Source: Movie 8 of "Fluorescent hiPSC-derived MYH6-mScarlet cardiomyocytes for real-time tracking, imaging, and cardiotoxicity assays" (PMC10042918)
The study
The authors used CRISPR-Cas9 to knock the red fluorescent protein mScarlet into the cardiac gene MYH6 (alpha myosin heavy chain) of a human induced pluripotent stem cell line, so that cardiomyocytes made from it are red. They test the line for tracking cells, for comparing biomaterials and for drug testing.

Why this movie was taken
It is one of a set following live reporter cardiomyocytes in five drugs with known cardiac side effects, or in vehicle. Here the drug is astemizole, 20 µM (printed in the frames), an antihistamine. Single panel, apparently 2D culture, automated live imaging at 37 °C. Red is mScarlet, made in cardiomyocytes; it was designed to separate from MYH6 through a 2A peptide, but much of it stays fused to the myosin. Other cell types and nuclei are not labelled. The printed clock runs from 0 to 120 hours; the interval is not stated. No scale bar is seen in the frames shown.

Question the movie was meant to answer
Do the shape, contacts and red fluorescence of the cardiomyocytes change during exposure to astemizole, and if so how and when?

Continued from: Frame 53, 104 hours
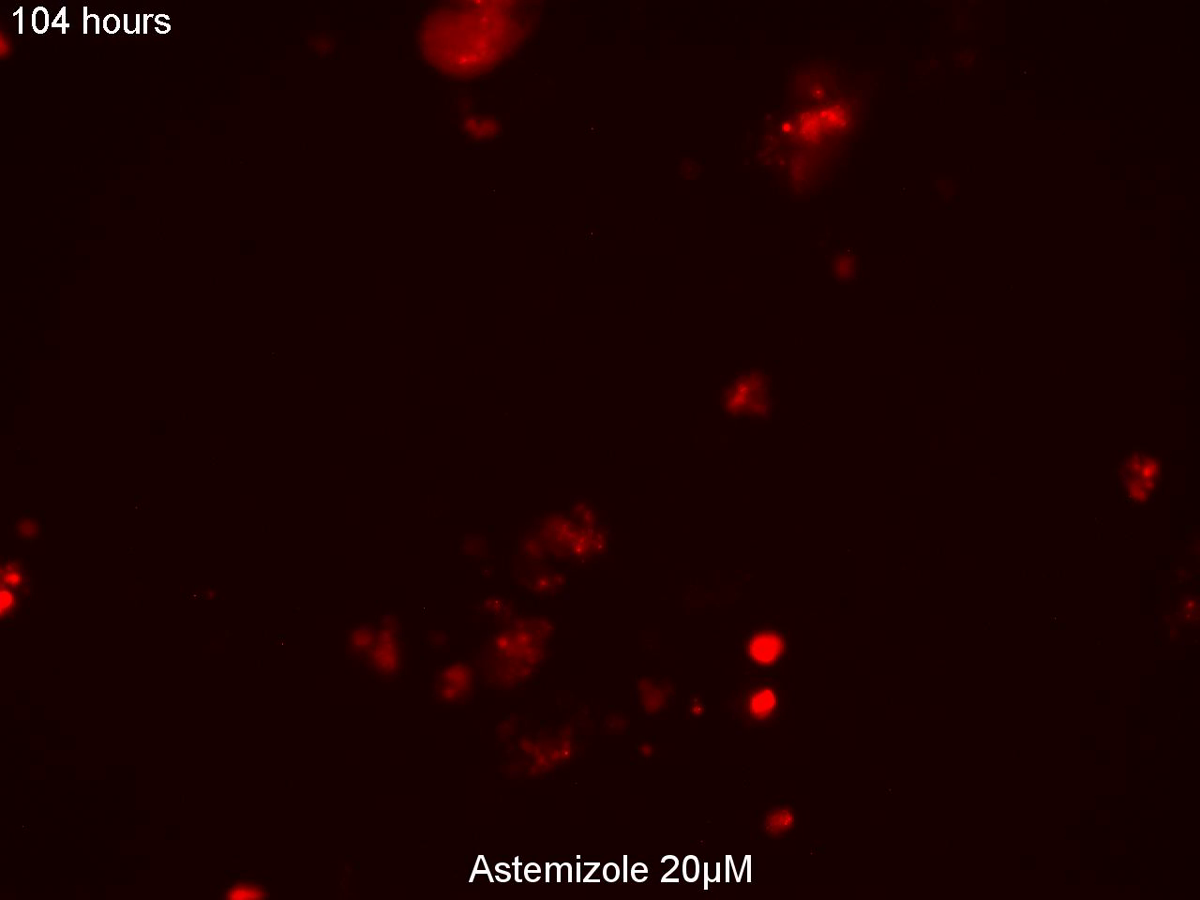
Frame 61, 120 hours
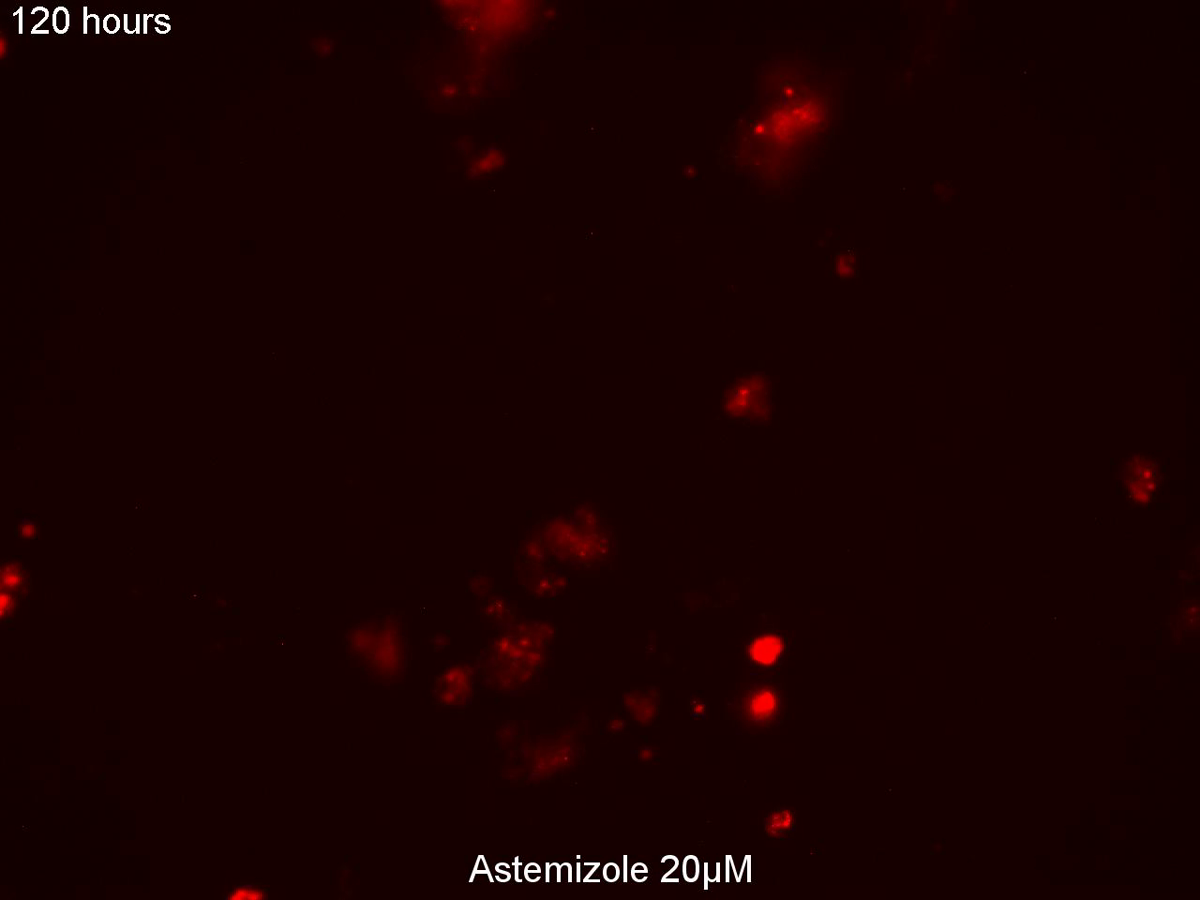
By 120 hours the labelled cardiomyocytes have settled into an end state of compact bodies and granular remnants, and none visibly respreads. The main exception is the upper mass: by 108 hours its smooth, rounded outline gives way to a ragged, granular form that extends out of view, with a dim, puncta-bearing skirt that remains to 120. Loss of cohesion with partial rupture is plausible, but a loose aggregate could simply have rolled. The small body beneath blurs into a faint disc at 108, then regains a compact, elongated form by 116, slightly displaced. Swinging out of focus on a tether would explain this better than rupture, if it is the same body.

The formerly wandering cell stays beside its bright neighbour, both retaining strong mScarlet; such immobility fits weak reattachment or inert, intact bodies. Softening of some remnants at 120 coincides with sharpening of others, indicating a focus shift rather than new reporter loss. Overall, shape and contacts fail from about 28 hours, with uneven mScarlet loss following. The labelled area ends 79% below its start, whereas the vehicle field ends within 3% of its own with spread cells, so a drug effect is well supported, though from one field each.

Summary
These iPS-derived cardiomyocytes carry mScarlet under control of MYH6, so the signal reports cardiac identity and, in part, cell integrity. Their shape depends on actomyosin pull balanced by adhesions to the substrate and to neighbours. From 0 to 24 hours the cells remodelled reversibly, and a chain from the wedge-shaped cell to the central cluster stretched and straightened without a general loss of mScarlet. At 28 hours a strongly labelled unit at lower left collapsed. At 32 hours the granular cell beside the chain lost its spread signal. By 36 hours the chain had snapped and cells on both sides compacted; by 40 hours the cluster's intense mass had become a faint granular patch. Most remaining attached cells then rounded or lost reporter by 48 hours. The last elongated cell rounded by 60 hours and disappeared between 84 and 88 hours. By 120 hours mainly compact bodies, aggregates and stationary granular remnants were left, with no visible respreading. The clock advances by two hours per frame but the image changes only every four, so no event is timed more finely than that.

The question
Answered for what changes and when, with some support for cause. Shape, contacts and fluorescence all change. Individual contacts loosen from 4 to 8 hours, some reversibly; lasting collapse begins at 28 hours, and the chain breaks between 32 and 36 hours. mScarlet loss is patchy, starting at 32 hours and clearer from 40 hours, and some rounded bodies stay strongly labelled to 120 hours. The study's vehicle movie, on the same clock, also has puncta and moving compact bodies at 0 hours, and its cells reshape, but they stay spread. Labelled area matches vehicle to 24 hours (down 4% against 2%), then falls 36% against 7% at 36 hours and 79% against 3% at 120. This points to astemizole, although each condition is one field with few cells. In lung cancer lines astemizole kills half the cells at 11-16 µM, in a study that found such antihistamines destabilise lysosomal membranes (PMC4972561), so 20 µM could well be generally toxic. The movie cannot separate detachment from death, or show beating or hERG block.

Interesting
First, the chain straightened under apparent load, then recoiled when it broke (24 to 36 hours), so contraction may speed contact failure. Confidence is moderate for tension, low for causation. Myosin inhibition with mavacamten or blebbistatin, alongside labelled junctions and traction measurements, would test this.

Second, puncta outlasted the diffuse signal in dying cells (32, 40 and 48 hours). Soluble reporter may leak while lysosomal or aggregated mScarlet stays; puncta at 0 hours and in vehicle mean they need not be drug-induced. Confidence is moderate that two pools exist, low about their identity. LAMP1 and phospholipidosis dyes and a membrane-impermeant DNA dye would help.

Third, compact bodies stopped moving. The share of small labelled bodies with one still in place four hours later rose from about one in six on the first day to nearly nine in ten on the last, but stayed near one in five throughout in vehicle. Unlabelled carrier cells may have died or stopped moving, which would suggest toxicity beyond cardiomyocytes; debris simply sticking is an alternative. Confidence is moderate for the arrest, low for its cause. Phase contrast with a nuclear label and viability dye would show it.

